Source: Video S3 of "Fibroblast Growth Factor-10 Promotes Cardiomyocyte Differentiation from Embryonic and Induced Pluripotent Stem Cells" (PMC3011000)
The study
The authors differentiate mouse embryonic stem (ES) cells towards heart muscle as embryoid bodies (cell aggregates started in hanging drops, then kept in suspension), and test what fibroblast growth factors, including FGF-10, do in this process.

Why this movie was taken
It is one of four real-time recordings of embryoid bodies, untreated or treated with 100 ng/ml FGF-10, in bright field or fluorescence. The ES cells (CGR8 line) carry EGFP driven by the cardiac α-myosin heavy chain promoter, so green marks cells that have switched on this heart-muscle gene. By file order and caption this is the FGF-10-treated sample in bright field, but the frames show green fluorescence on a dark background. The caption may be swapped with that of Video S4 (FGF-10, fluorescence); treatment is therefore probable, not certain. Single panel, 548 by 560 pixels; 21 frames, only about 6 distinct. Day of culture, frame interval and scale are not given.

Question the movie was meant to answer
Do the EGFP-positive cells of the embryoid body move over time, and if so, how is the movement distributed and coordinated across the aggregate?

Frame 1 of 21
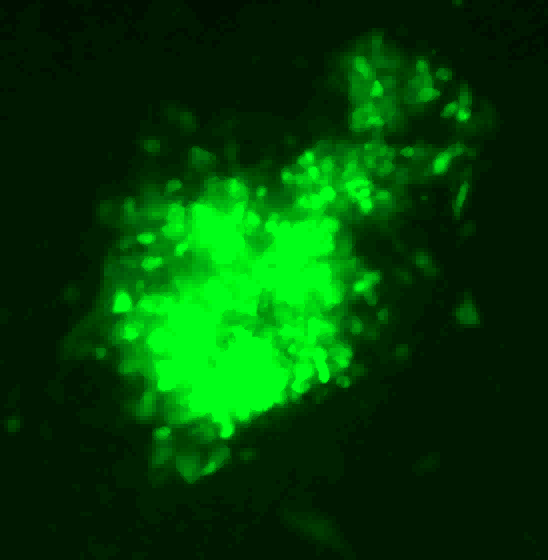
The embryoid body holds a large population of cells that have already committed to heart muscle, because they have switched on the α-myosin heavy chain promoter and filled with EGFP. That gene encodes a motor protein of the sarcomere. From other work, ES-derived cardiomyocytes of this kind build sarcomeres, fire spontaneous action potentials and contract when calcium rises; gap junctions pass the excitation between neighbours, so a connected cluster can beat together from one pacemaker site. EGFP reports cardiac identity, not calcium or force, so contraction can show only as displacement of labelled cells. The test is whether they move and whether separate regions move in step, probably after FGF-10 treatment.

Cardiac cells are unevenly distributed here. Most are packed into a dense mass, where saturated signal and overlapping cells hide individual outlines and would mask small internal motions. A looser band of distinct rounded cells leads from it to a smaller satellite cluster, a possible but unproven route for electrical or mechanical coupling. Scattered spindle-shaped and triangular cells around the edge suggest that the aggregate has attached and spread, though this is a guess. Unlabelled cells probably fill the gaps. One frame cannot show whether the tissue is beating.

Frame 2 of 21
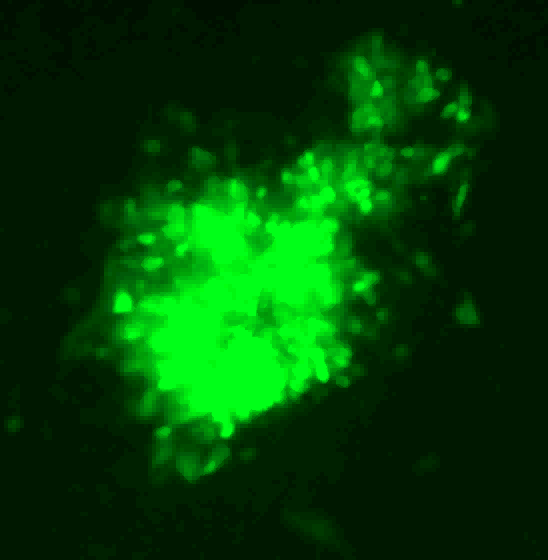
The dense mass of cardiac cells tightens slightly, as expected if its cardiomyocytes are starting to shorten together: it becomes a little under 1% narrower. The isolated triangular cell and its neighbours on one flank edge inward, while the elongated and rounded cells on the opposite flank shift the other way. Between them, the small gap at the core narrows and labelled cells crowd into a more continuous patch. That crowding would raise the EGFP signal there without any new promoter activity, although a focus change could contribute. The connecting band moves toward the mass almost as far as the flanks do, and the satellite cluster follows about half as far. The dim elongated cell beyond the lower margin stays put, so the whole field is not drifting.

Opposed displacement suggests internal shortening, with sarcomeres probably pulling on neighbours through cell junctions, rather than crawling, which would carry cells independently. The displacement is small, and without relaxation or repetition it is not yet a beat. The band and satellite are mechanically linked to the mass, but nothing here shows whether they are excited with it or merely pulled.

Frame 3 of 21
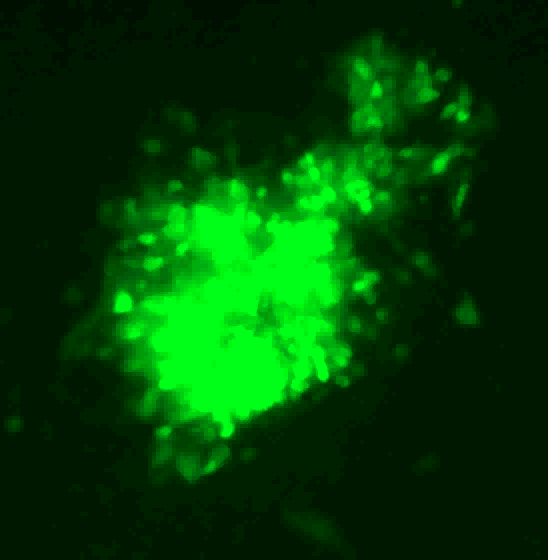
The contraction grows and spreads unevenly through the embryoid body. The flank with the triangular cell moves inward more than half as far again as in the previous frame, whereas the opposite flank gains only a little and the lower margin holds. The connecting band now shortens clearly, and the satellite cluster and the spindle-shaped cells beside it are drawn more than twice as far toward the mass as before. The gap at the core closes slightly more.

The cardiomyocytes are therefore not all in the same phase. The parts nearest the lower margin and opposite flank may be near or past peak shortening while the band is still catching up. In heart tissue generally, excitation passing from cell to cell through gap junctions delays distant regions; that could explain the order here, but so could slow transmission of a pull through compliant tissue, or line-by-line image capture. The satellite is displaced with little internal shortening, so the band probably hauls it. Recoil of both flanks together would favour a beat over a slow change of shape.

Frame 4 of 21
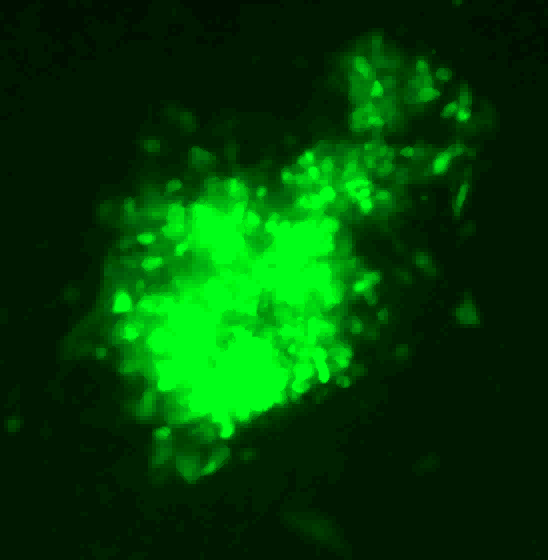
The embryoid body relaxes almost completely within one frame step, reversing the earlier tightening. The triangular cell and its neighbours move outward, while the elongated cell and its rounded neighbours on the opposite flank move the other way. The connecting band lengthens again and the satellite cluster returns with it, by about as much as the flank opposite the triangular cell. Labelled cells around the core spread into a less continuous patch, and cells along the flanks separate more clearly. Their EGFP need not have changed, because thinner overlap, or a small focus shift as the tissue moves, would do this.

This paired recoil favours a beat over crawling or slow compaction. In cardiomyocytes generally, calcium is pumped back into the sarcoplasmic reticulum and out of the cell, cross-bridges detach, and stretched tissue springs back; that probably happens here, though calcium is not measured. One cycle does not establish rhythm. The satellite's full return shows that it is elastically tied to the mass, but not that its own cells have contracted.

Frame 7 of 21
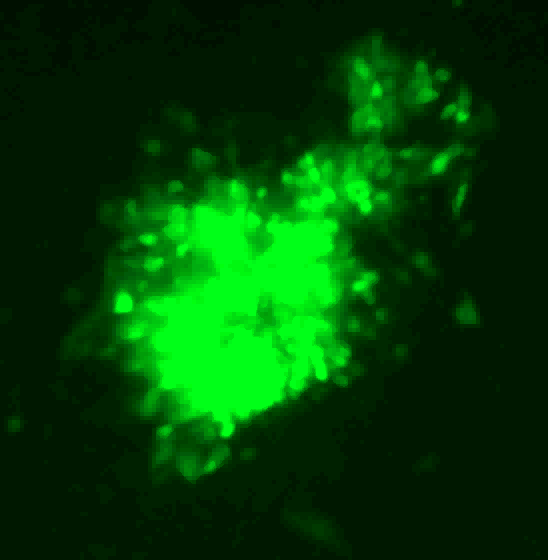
After staying slack for two more frames, the dense cardiac mass contracts again, and more fully: it narrows by almost 2%, as expected when cardiomyocytes shorten together and drag their neighbours. The triangular cell and the oval cells near it have moved inward, the elongated cell and its rounded neighbours on the opposite flank have moved toward them, and cells at the lower margin are drawn up. The core's EGFP patch is more continuous and brighter, probably from crowding or a small focus change rather than new reporter protein.

Tightening, release, a pause and renewed tightening fit beating better than crawling. Both flanks travel farther than they did in frame 3, so this is a second beat, or a fuller phase of one, and not a replayed image. It comes four frames after frame 3, but no rate in real time can be inferred.

The connecting band shortens by a similar fraction to the mass, which points to contraction of its own cells, since a slack strip that was only pulled should stretch. The satellite moves toward the mass nearly as far as the flank opposite the triangular cell, yet hardly shortens internally. It is probably being hauled; electrical coupling remains unproven.

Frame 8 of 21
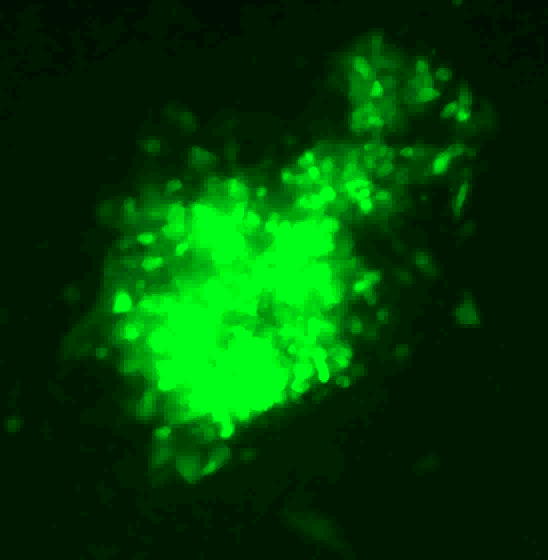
The dense cardiac mass relaxes again, and its edge recoils outward together within a single frame step, leaving less than a fifth of the shortening. The triangular cell and the oval cells near it move away from the centre, the elongated cell and its rounded neighbours on the opposite flank shift the other way, and cells at the lower margin drop back. Around the core gap the EGFP patch breaks up and cell borders reappear, as expected when crowded cells spread apart, though a small focus change may add to this.

Outward motion in several directions rules out drift of the whole field. It fits cardiomyocytes releasing tension nearly in step, probably as calcium falls and stretched tissue springs back, but an unknown frame interval could hide short delays between regions. The connecting band, the satellite and the spindle-shaped cells beside it recoil away from the mass in the same step and by a similar proportion, which strengthens the case for mechanical linkage; passive pulling still suffices for the satellite. Relaxation is slightly less complete than in frame 4, so the camera has probably caught this beat at an earlier point in its relaxation.

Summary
The embryoid body contains a dense mass of cells that have switched on the α-myosin heavy chain promoter, joined by a looser band to a smaller satellite cluster. It beats repeatedly. It starts relaxed (frame 1), tightens (frame 2), tightens further on one flank, in the band and in the satellite (frame 3), and relaxes (frame 4). After a pause it contracts more fully in frame 7 and is almost slack in frame 8. The later frames show further contractions at frames 11, 15 and 18, so five beats follow one another about four frames apart. At full contraction the mass narrows by roughly 2%, cells on opposite flanks move toward each other, and labelled cells at the core crowd together.

This is best explained by cardiomyocyte beating: sarcomeres shorten, neighbours are pulled through junctions and matrix, and stretched tissue springs back. In other work, aggregates of α-myosin heavy chain-positive ES-derived cells fire spontaneous action potentials about 126 times a minute and carry connexin-43 at cell borders (PMC1896009); neither excitation nor calcium is measured here. The reversible brightening at the core probably reflects crowding or focus, not new EGFP. Many relaxed frames look nearly alike, but contracted frames differ in extent, so the later beats are not replays.

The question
Yes, the EGFP-positive cells move, and they move as a coordinated, reversible contraction rather than crawling or drift. The movement converges on the dense mass: largest on the flank with the bright triangular cell, somewhat smaller on the opposite flank, in the band and in the satellite, and absent in the dim elongated cell beyond the lower margin. All regions join every beat, but not in perfect step. Early in a beat (frames 2, 14, 18) the satellite lags behind the lower margin and the flank opposite the triangular cell; late in a beat (frames 3, 15) it remains more displaced than they do. The flank with the triangular cell lies in between, so its lag behind the opposite flank cannot come only from the image being captured line by line from top to bottom. Saturation hides movement inside the mass. The spacing of beats is fairly regular in frames, but the rate is unknown without timing. The companion FGF-10 file is bright field, which supports a caption swap and makes treatment likely. In the untreated fluorescence recording one cluster visibly twitches about twice in 21 frames, but unknown frame intervals and scale, and one sample each, prevent any conclusion about FGF-10.

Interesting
First, the band and satellite follow the mass late. The band hardly shortens in frame 2 but shortens strongly in frame 3, and the satellite is hauled toward the mass with little shortening of its own. I am fairly sure of the order, because it recurs, but not of its cause: conduction delay, slow mechanical transmission and, in part, line-by-line capture are all possible. Fast calcium or voltage imaging, before and after cutting the band, would separate electrical coupling from pulling.

Second, force reaches beyond the visible cardiac tissue unequally. The faint, isolated triangular cell beyond the flank opposite the bright one edges inward slightly with each beat, whereas the dim elongated cell beyond the lower margin does not measurably move. Unlabelled cells or matrix may link only the first to the mass. Confidence is moderate, because the shift is small. Traction-force microscopy with bead tracking and matrix staining would test it.

Third, a low-EGFP pocket near the core persists through every beat, filling in slightly at each contraction and reopening at each release. It could hold unlabelled cells, a cavity or out-of-focus tissue. Its persistence is fairly certain, its identity unknown; confocal sections with nuclear, troponin and fibroblast or endothelial markers would resolve it.

